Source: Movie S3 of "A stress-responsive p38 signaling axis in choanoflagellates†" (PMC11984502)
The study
The authors treat cultures of the choanoflagellate Salpingoeca rosetta, a close living relative of animals, with a library of human kinase inhibitors to ask what kinases do in its cell physiology. The cells are grown together with a prey bacterium, Echinicola pacifica.

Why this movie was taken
It shows live cells under one inhibitor chosen for follow-up, sorafenib, which in humans inhibits several tyrosine and serine-threonine kinases. The culture was treated with 10 µM sorafenib; a separate movie shows the vehicle (DMSO) control. This is a single panel cropped from a wider field to follow one cell. Imaging is differential interference contrast (DIC, grey, no fluorescent marker) with a 100× oil objective. The clock printed in the frames runs from 0 to 60 min over 61 frames, so about 1 min per frame. Scale bar 5 µm. The black arrowhead was added by the authors to mark a region of the cell to watch.

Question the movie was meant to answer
Does the appearance of the cell change during an hour of sorafenib treatment, and if so how, where and when?

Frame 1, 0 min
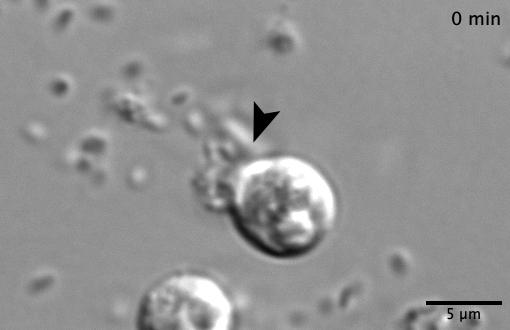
*Salpingoeca rosetta* feeds by beating a single apical flagellum, which draws water through a surrounding collar of actin-filled microvilli. Bacteria caught on the collar are engulfed near its base and digested in food vacuoles. The collar and the cell's shape depend on cortical actin, membrane tension and membrane traffic, which kinases help regulate in other eukaryotes. Sorafenib, designed against human kinases, tests whether such signalling maintains this architecture here. Its targets in this cell cannot be read from DIC, and an effect on the prey or a general toxic effect would also have to be considered.

At clock zero the cell looks intact: its body is rounded, about 6–7 µm across, with a smooth, continuous edge and no obvious blebs. The cytoplasm is granular and holds larger compartments, probably food vacuoles, although the nucleus cannot be identified with confidence. The arrowhead marks what is probably the apical side, where a faint straight projection leaves the body, plausibly part of the collar seen edge-on. Bacteria-sized particles clustered beside it may be prey held there, or simply stuck debris. No flagellum is clearly resolved. A neighbouring cell is also round, and prey-sized bacteria are scattered around both. This is the baseline for judging the marked region; one frame cannot reveal any drug response.

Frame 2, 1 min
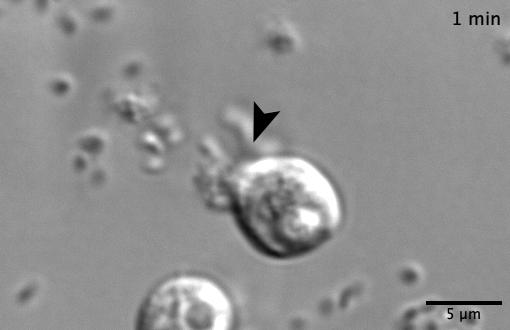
The cell is still reshaping and moving its contents, so its cortex and cytoplasm remain dynamic, but nothing yet stands out as a drug response. The body, nearly round before, now has a slight corner at the pole opposite the projection and attached particles, probably the basal end. A small change in cortical tension could cause this, as could a slight roll of the cell. Inside, a large, rounded compartment near that pole is now better defined, probably a food vacuole that moved or came into focus. The neighbour's compartments look different too.

At the marked region, the straight projection now looks bent, and a separate soft, pale patch lies between it and the body. This weakens the earlier reading of a simple edge-on collar: it could be flexing microvilli, a bacterium held on them or a small membrane bulge. Some of the nearby particles have shifted or left, so they are only loosely held. The patch must persist or grow before it counts as a change in the cell.

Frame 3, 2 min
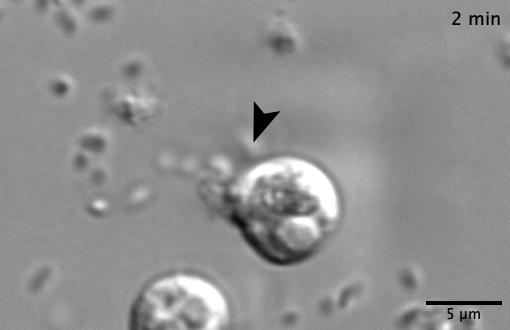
The cell keeps rearranging its contents while its surface stays intact, so there is still no clear drug response. The corner seen a minute ago has smoothed out, so it was a passing deformation or a roll of the cell rather than the start of a shape change. The large compartment opposite the marked region is now sharply bounded, roughly 2.5–3 µm across, with a smoother interior and the granular cytoplasm packed beside it. It is probably a food vacuole; movement, rotation or better focus could explain the clearer outline, so growth cannot be claimed.

At the marked region, the bent projection is no longer visible and only a faint, displaced pale spot remains. This weakens the idea of a stable membrane bulge and favours a flexing structure leaving focus, or a loosely held bacterium. The particles at the cell's flank have also rearranged, possibly through flagellar flow or drift, though no flagellum is resolved. Disappearance from this focal plane does not show that a collar has been lost.

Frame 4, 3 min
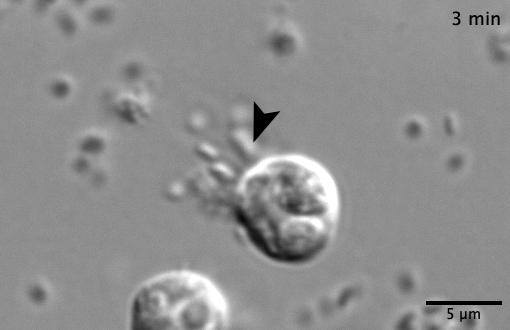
The cell probably still has a working feeding surface, because rod-shaped bodies the size of its prey now lie beside the marked region, with several long axes pointing outward from the cell. Bacteria held along a collar would look like this, and water drawn by a beating flagellum could bring them there. Neither the microvilli nor the flagellum is resolved, however, so bacteria stuck to debris or extracellular material remain possible. An elongated body has reappeared at the arrowhead, looking much like the nearby rods. This supports a bacterium or a collar edge moving in and out of focus, and further weakens the membrane bulge reading.

The cell's surface remains continuous, with no bleb. Its large compartment keeps its place but now shows an uneven interior with a small speck, perhaps partly digested prey. The neighbour's compartments also look sharper, so a focus change probably explains much of this. No drug response is evident yet.

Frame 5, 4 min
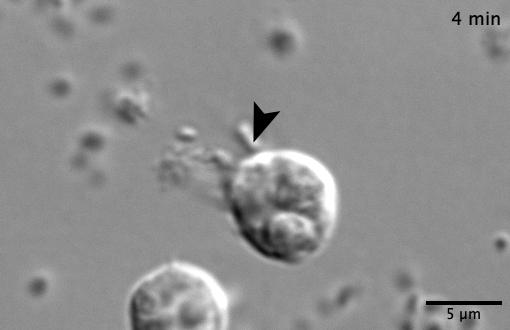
The cell still appears to carry a collar, now better placed: a faint fan of fine lines leaves the flank beside the marked region and reaches roughly 4–5 µm outward, with bacteria-sized particles at its far end and along one edge. This is what a cone of microvilli holding prey would look like, although single microvilli and the flagellum are still not resolved. It corrects the earlier reading that the arrowhead marks the collar itself: the apical pole probably faces this fan, and the arrowhead marks the shoulder next to it.

On that shoulder, the rod-like body stays for a second minute and is sharper, its inner end close to or touching the cell surface. A bacterium attached there or a short surface protrusion both fit. The body has broadened slightly toward the fan, but the neighbour's outline also changed, so a roll or focus shift may explain it. The large compartment persists, with uneven contents. There is no bleb or clear drug response yet.

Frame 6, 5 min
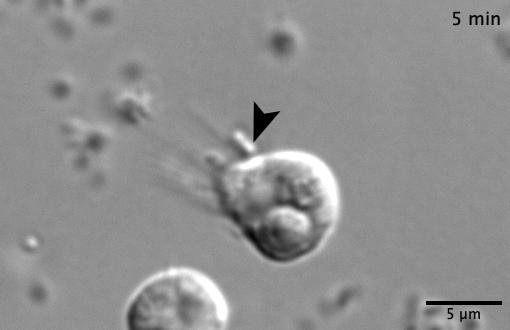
The cell still has an extended collar and so probably keeps the actin cores that support its microvilli. Several straight, fine lines now run at least 5 µm outward from a broadened apical face, flaring slightly as a cone of microvilli would. This confirms last minute's placement of the apical pole; the clearer view probably comes from a roll or better focus rather than new growth. The flagellum is still not resolved.

The particles on the outer collar have gone from view, and new specks lie farther out, so they may have been released and carried off. Engulfment was not seen. The rod on the marked shoulder remains, now crisp and about 1.5 µm long, which favours an attached bacterium over a membrane protrusion.

Beneath it the cell edge dips slightly, making the body more pear-shaped. Cortical tension or rotation could explain this. The large vacuole looks more sharply rounded, but no clear drug response is evident.

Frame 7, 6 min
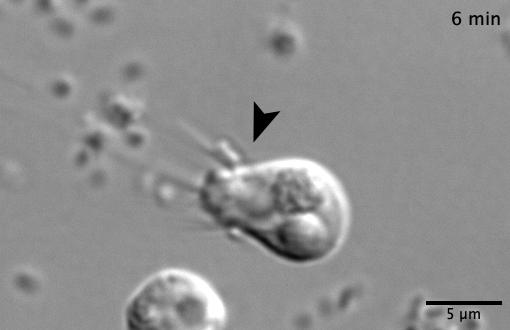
The cell pushes its apical end outward and becomes a pear with a narrow neck, about 10 µm long against roughly 8.3 µm a minute ago. The apex advances by more than 1 µm and the basal pole by about 0.6 µm, while both flanks flatten. A roll into side view probably contributes little: the collar already pointed this way a minute ago, and the large vacuole, the granular mass and the pale area toward the neck keep the same arrangement. Cortical reshaping that drives cytoplasm apically fits better. A pear alone is no sign of damage.

Fine lines diverge from both sides of the neck, as the edges of a microvillar cone would, and a line between them may be the flagellum. The rod has moved about 1 µm with the shoulder, which supports attachment to the cell or collar. A small particle sits at the opposite flank, also near the collar base, where prey is normally taken up; no uptake is seen.

Inside, the coarse granular mass, perhaps a vacuole of partly digested prey, lies beside the large smooth vacuole. The paler area toward the neck could be the nucleus.

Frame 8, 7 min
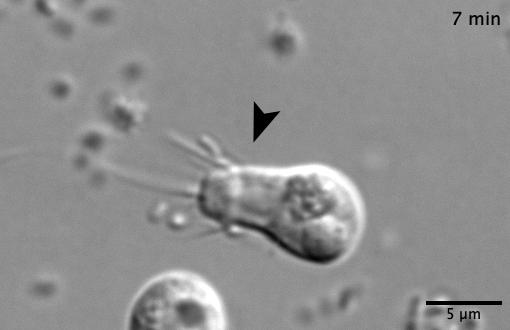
The cell keeps lengthening into a flask, now about 11 µm long: its basal end moves outward by 1 µm in this minute while the apical tip stays almost in place. Both flanks now curve inward at the neck, the region under the arrowhead. The neighbour's outline barely changes, so focus explains little, though some tilt could remain. Contraction around the neck that pushes cytoplasm basally is one guess. Other cells in the same treated field also become pear-shaped within these minutes, so the reshaping is not peculiar to this cell, but a shared cause such as handling cannot yet be told from the drug.

Microvilli leave both flanks at the ends of a pale transverse band, probably the collar's attachment ring, with an apical dome of about 2.5 µm beyond it. A single long filament from that dome is probably the flagellum; its visibility may mean slow beating or a pause.

The rod has shifted toward the collar and looks thinner and bent, which weakens the simple bacterium reading; a displaced microvillus is possible. The granular mass persists, while the large vacuole's contents look uneven again.

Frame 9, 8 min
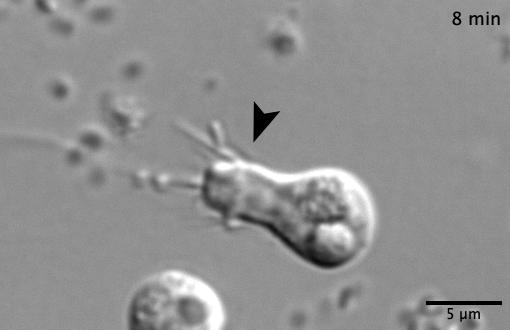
The cell draws out its neck into a waist between the collar and the basal body. The basal end moves outward by a further 0.8 µm, bringing the cell to about 11.7 µm, and the waist thins from roughly 4.4 to 4 µm; on the marked side a nearly straight edge is now concave. The apical dome keeps its width and the neighbour barely changes, so real cortical reshaping fits better than defocus. The neck may be contracting, perhaps by actomyosin, or simply thinning as the same cytoplasm is stretched over a greater length.

Several other cells in this treated field are also pear-shaped or putting out an apical neck. The few cells of the DMSO movie stay round or drop-shaped for an hour, without a flask. That makes a treatment effect plausible, although the control was sampled only every 5 min and may have been prepared differently.

Vacuoles stay crowded in the basal bulb. The rod now forks away from the collar's edge with its base in place, as an attached bacterium or a splayed microvillus bundle would. Two particles from beside the collar now line up along the probable flagellum. They may be stuck to it, consistent with slow beating, or merely overlapping it; no uptake is seen.

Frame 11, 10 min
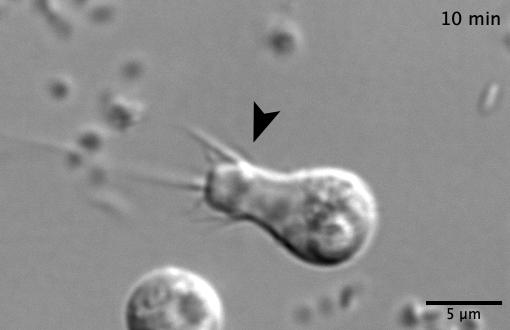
The cell has stopped lengthening and now holds its flask shape. It is still about 11.5 µm long, and the waist stays near 4 µm, with the dip on the marked flank if anything slightly shallower. That argues against a constriction cutting the cell in two and fits a cortex settled near a new balance of tension. There is still no detached bleb or leakage, so no membrane damage is evident. Two other treated cells now carry an apical neck or lobe of their own, so the flask is a shared response, whatever causes it.

The forked rod persists at first, then is gone by 10 min, leaving straight microvilli at that edge of the collar. This favours a loosely held bacterium, although a splayed bundle rejoining its neighbours remains possible. The opposite flank has also lost its particle, and fine microvilli now show there. The flagellum's particles have gone too, probably released or drifted away; no uptake is visible. The flagellum remains traceable, so it may still be beating slowly.

The large vacuole now shows a textured core, but the neighbour's interior changed too, so focus may contribute.

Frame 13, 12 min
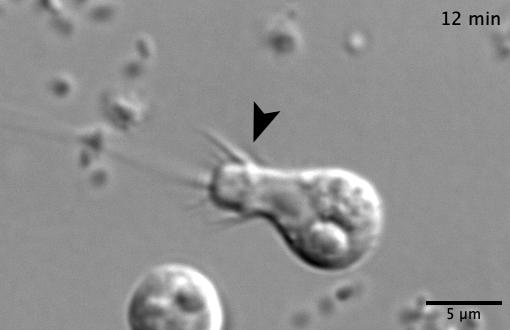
The cell keeps its flask shape while its contents rearrange, so the cortex is near balance. Both ends have shifted basally by 0.3–0.4 µm, making this movement of the whole cell rather than growth. The waist narrows slightly, to about 3.5 µm: the marked flank has straightened while the opposite one curves in more sharply, from uneven cortical tension or a slight roll. The collar's base has moved basally more than the tip, so the apical dome beyond it is now about 3 µm long.

An oval body with a darker centre showed in the neck at 11 min and is still visible, though less crisply. It is probably the nucleus and nucleolus, which supports the earlier guess; in *S. rosetta* the nucleus is central and the food vacuoles lie basal to it (PMC6481868). The large vacuole's textured interior now looks smooth and sharply bounded, too quickly to credit digestion over focus or turning.

Several microvilli now separate along the marked edge of the collar. The flagellum lies at a new angle, so it can still move, but the nearby particles have hardly moved: they may be stuck, or flow may be weak.

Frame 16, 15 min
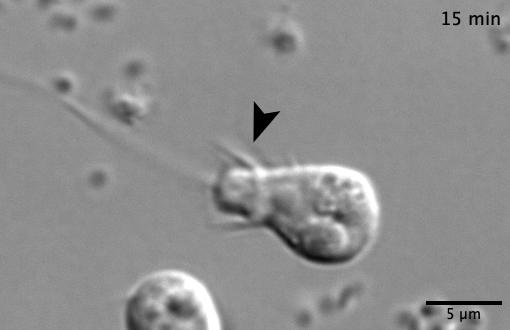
The cell is giving up its flask shape: the waist is filling out and the body shortening, as if the cortical tension that held the neck narrow is easing. The marked flank loses its dip, is nearly straight by 14 min and slightly rounded by 15 min, while overall length falls by about 0.5 µm. The change builds over successive minutes, so it is more than flicker, but a roll could contribute and the neighbour is changing outline too.

At 15 min a few very short, fine projections stand out from that flank, basal to the collar. They could be small filopodia, microvilli seen from another angle or stuck material, and must persist before counting as a drug response.

The particles overlapping the flagellum are gone by 13 min, and the flagellum changes curvature each minute. Its clear outline suggests slow or paused beating, and nearby particles barely move, consistent with weak flow. The collar persists, with no bleb. The large vacuole looks more oval and textured again, probably from turning or focus.

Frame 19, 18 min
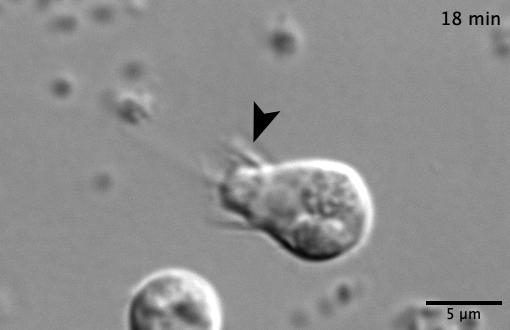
The cell continues to relax from a flask into a compact pear, probably as tension around its neck eases and cytoplasm moves back toward the apical side. Over three minutes it shortens by roughly 0.9 µm, to about 10.3 µm, with its two ends drawing together; the marked flank bulges gently outward and the step between apical dome and neck softens. Some roll probably contributes, since the oval nucleus and the vesicles of the granular mass become clearer while the large vacuole takes on a lobed outline. Vacuole fusion or division cannot be claimed.

The short projections on the marked flank are gone by 16 min, so they were not a lasting response. Fine lines at the basal end appear only at 17 min.

The collar persists, its marked edge now a looser fan of blurred microvilli, and short fine lines flank the dome's tip. The flagellum fades from view, through defocus or faster beating; nearby particles still barely move. No bleb is visible. If the flask was a response to sorafenib, it is fading while the drug is still present.

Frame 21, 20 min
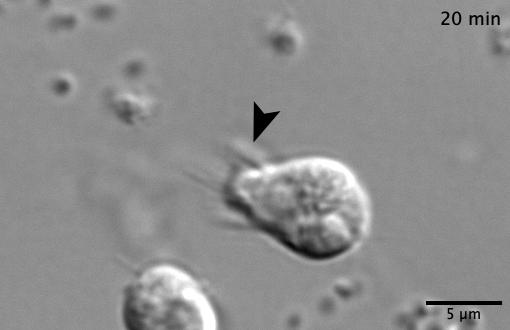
The cell goes on shortening gradually, by about 0.2–0.3 µm each minute to 9.8 µm, and its apical dome merges into a tapering neck. Both ends draw in about equally, so cytoplasm is probably returning to a rounder body as tension at the neck falls. The step below the dome softens most at 20 min, when the surrounding particles also change focus, so tilt or a different optical section may explain part of that look.

Fine lines stand out from the basal end at 19 and 20 min, as they did at 17 min. They recur near the same pole, so thin filopodia are possible, but strands of stuck material would look alike.

The flagellum is still present: it reappears at 19 min as a long filament from the dome, so its earlier fading was not loss. At 20 min only a straight line about 3 µm long is clear there, either its base or a microvillus. Microvilli remain on both flanks, though they blur beside a pale patch at the marked edge, which must persist to count as membrane swelling.

The large vacuole's lobes look separate, but focus prevents calling it division. The neighbour turns oval and shows a fine projection.

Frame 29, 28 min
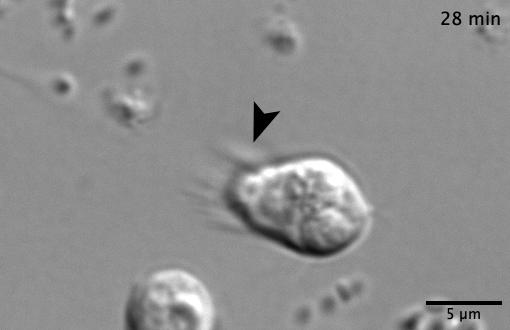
The cell has settled into its compact pear shape, so the relaxation of the neck has largely run its course. Its length stays near 9.7 µm for eight minutes, while the last step between dome and neck smooths into a continuous taper, most clearly at 28 min, when a slight tilt or focus change also occurs. Another treated cell in the field that had formed a flask has also rounded up by about 25 min, so the reversal is shared too.

Fine processes keep returning at the basal pole: two thin lines at 21–22 min and a short one from 26 to 28 min, apart from a particle that touches the pole at 23 min and leaves. The neighbour also carries several short projections in these minutes. Filopodia are the likeliest reading, though stuck strands remain possible.

The pale patch at the marked edge has persisted, but without steady growth and still among fine collar lines. That favours a fold or out-of-focus sheet of microvilli over swelling membrane. The collar remains on both flanks, and a long faint filament at 25 min is probably the flagellum.

A small ring, perhaps a vesicle, shows in the apex most clearly at 28 min. The nucleus is clearest around 24–27 min, and the large vacuole looks rounder again, which weakens division.

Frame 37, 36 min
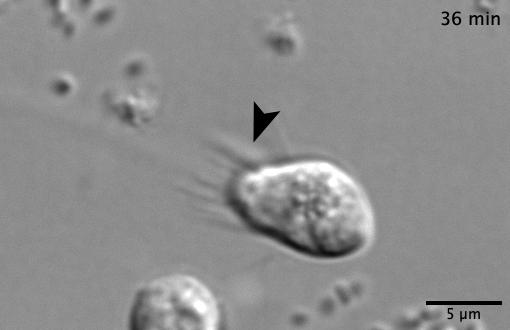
The cell starts a second, slower lengthening: its basal pole creeps outward while the apex stays fixed, taking it from about 9.7 to 10.3 µm in eight minutes. No neck forms this time and the pear only slims slightly, so the whole cortex is probably readjusting, with some roll possible. The short basal projection fades from view after about 30 min.

Thin processes now appear on both flanks. From 29–31 min faint lines leave the flank opposite the mark, and by 32–34 min one runs straight for about 5 µm toward the neighbouring cell. A fine line also stands on the marked flank, basal to the collar, from about 32 min and is clear by 35–36 min. Filopodia or extracellular strands both fit; *S. rosetta* is known to make filopodia (PMC6481868).

The collar persists. Microvilli at its marked edge become straighter and clearer by 35 to 36 min, with the pale patch lying alongside them, which further favours a fold or out-of-focus microvilli over swelling membrane. A faint filament reaching far beyond the collar is probably the flagellum.

The small apical ring recurs, so it is probably a real vesicle moving through focus. The large vacuole's boundary blurs while the granular vesicles sharpen, more likely by turning or focus than by fusion.

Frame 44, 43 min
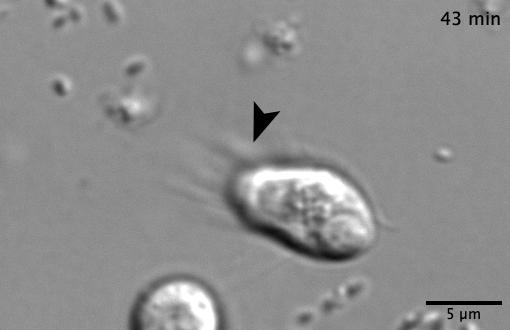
The cell keeps lengthening very slowly, to about 10.5 µm by 42 min, and carries thin processes that last, probably filopodia. The line on the marked flank, seen since before 36 min, remains faintly visible until about 42 min, so it passes the persistence test. On the opposite flank a straight process about 5 µm long still runs toward the neighbouring cell, and another near the basal pole shows from 38–39 min and stays, about 2 µm long and curved by 43 min. Filopodia also occur in untreated *S. rosetta* (PMC6481868), where they are thought to help choanoflagellates settle (PMC7895527), and adhesive strands are possible, so these alone do not prove a sorafenib effect.

The collar keeps its microvilli beside the lasting pale patch. The flagellum appears at 42 min as a long curve far beyond the collar, so it is intact and probably beating slowly or pausing.

The nucleus becomes clearer from 40 min. At 43 min the large vacuole is round again, about 3 µm across with textured contents, which argues against lasting division. Surrounding bacteria change focus then too, so the collar's blur, the thicker cell edge and a momentarily shorter outline are probably optical.

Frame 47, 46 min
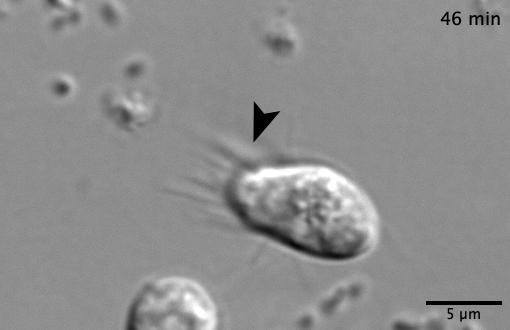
The cell continues its slow lengthening, to about 10.7 µm, and slims as it does so, while thin processes show on both flanks and at the basal pole. A line basal to the collar on the marked flank is visible again at 45 and 46 min. The opposite flank carries at least two separate lines, and the basal process looks longer and straighter but fainter. Filopodia, perhaps anchoring the cell to the glass, remain the best guess. Bacteria and processes change focus together from 44 min, however, so new outgrowth cannot be claimed.

The collar still has distinct microvilli, sharper by 46 min, so the blur at 43 min was optical. The flagellum appears only at 45 min, as a smooth curve reaching roughly 15 µm from the apex; it is intact and moving in and out of view, but its beat cannot be measured at this rate.

The large vacuole's rim fades at 44 min with the focus change, so this is not evidence of its loss. The apical ring returns at 46 min, supporting a real vesicle. No bleb is visible.

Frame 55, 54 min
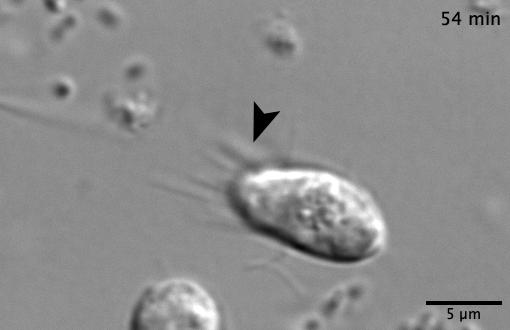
The cell goes on lengthening, to about 11.1 µm, while its thin processes on the flank opposite the mark lose their straight shape, suggesting that strands once held taut have gone slack. The basal pole advances gradually by about 0.4–0.5 µm while the apex stays almost in place, so the pear becomes a little slimmer, continuing the drift of the earlier minutes. A slow cortical readjustment fits, though a slight roll could add to it.

Those processes are straight or faint until about 50 min. A wavy, curving strand first shows faintly at 51 min, has bent into a wide V at 53 min and has a different shape at 54 min. Filopodia that lost their grip on the glass would look like this, as would floppy extracellular strands; whether the strand still joins the cell is unclear. The process on the marked flank comes and goes in focus, clearest at 49 min.

The collar persists, with its pale patch little changed. A long filament far beyond it at 47 and 54 min is probably the outer flagellum. The large vacuole's rim stays unclear around the granular vesicles. There is no bleb. The few DMSO cells show no such lengthening in their first hour, but that movie is too coarse to tell whether they carry similar fine strands.

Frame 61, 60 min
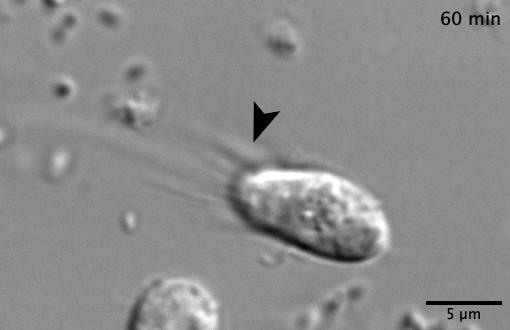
The cell ends as a slim pear, about 11.3 µm long, while a process on the flank opposite the mark draws in and curls. The longer wavy strand is gone by 55–56 min, lost, retracted or out of focus. A shorter process joins the flank, bends into a hook and ends as a small loop by 60 min. A filopodium slackening after losing its grip fits this, as does a sticky strand recoiling. The line on the marked flank, seen until 55 min, fades to a stub. A tiny notch near the basal pole from 58 min is too brief to interpret.

The outer flagellum lies at a new angle almost every minute and sweeps in a long arc at 60 min, so it still moves. Microvilli remain long and distinct beside the arrowhead.

Over the hour the cell went from round to flask to compact pear and then slowly elongated again, with no lysis and no loss of collar or flagellum. At least two other treated cells passed from round through a flask to a compact shape, while the few DMSO cells stayed round or drop-shaped, so a treatment effect on the early flask is likely but not proved. The late slimming is clear only in this cell.

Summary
*Salpingoeca rosetta* feeds by beating one apical flagellum, drawing water through a collar of actin-filled microvilli that traps bacteria. Cortical tension helps set the shape of the cell body. Under sorafenib, this cell was round and about 7 µm across at 0 min. From 5 min its apex pushed outward, then its basal end, so that it grew from about 8 to 11.7 µm between 5 and 8 min and became a flask with a narrow neck and an apical dome beyond the collar ring. The flask held until about 14 min. The neck then relaxed, and by 20–28 min the cell was a compact pear about 9.7 µm long. From about 28 min its basal pole crept outward again, slimming and lengthening the cell to about 11.3 µm by 60 min. Thin processes recurred at the basal pole from 17 min, stood on both flanks from about 30 min, and went slack or curled after 51 min. Collar and flagellum persisted, no lysis appeared, and uptake of prey was never seen.

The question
Yes, the appearance changes, in two phases: a fast, reversible elongation at 5–8 min that relaxes by 20–28 min, and a slow one from about 28 to 60 min. The first is centred on the neck and apical half, under the arrowhead; the second adds length at the basal pole. Compare 0, 8, 28 and 60 min. The collar at the mark is kept. Several other cells in the same treated field also turn pear- or flask-shaped, and two that stay in view round up again by about 25–30 min. The four cells of the DMSO movie stay round or drop-shaped over their first hour. Sorafenib is therefore a likely cause of the early flask, but not a proved one: the control is small and sampled every 5 min, handling could start an early transient, and DIC shows no kinase activity. Squeezing between surfaces is less likely, because tight confinement makes most *S. rosetta* cells retract the flagellum within minutes (PMC7895527), and here it stays.

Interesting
1. *Reversible neck and apical dome (5–20 min).* The dome reached about 3 µm beyond the collar ring, then sank back while the drug was still present. A transient actomyosin contraction around the neck could push it out. I am confident of the shape change, but its cause is a guess. Test with volume imaging of membrane and F-actin, with and without myosin inhibition, in drug and DMSO, adding drug during imaging.

2. *Bacteria leave the collar as the flagellum becomes easy to see (5–16 min).* Bacteria on this collar are gone by about 10 min, whereas two control cells keep many around theirs for the hour. Slow beating or a deformed collar could weaken the feeding current. Confidence is low, because one frame per minute cannot measure beating. Test with high-speed imaging, bead tracking and fluorescent-prey uptake.

3. *Thin processes that persist, then slacken (17–60 min).* One ran straight for about 5 µm toward the neighbouring cell. They could be filopodia losing their grip, or recoiling extracellular strands. Confidence is high that they are real, low on their identity or on a drug effect, since the control movie is too coarse to show them. Test with membrane and actin labels, matched DMSO imaging and drug washout.

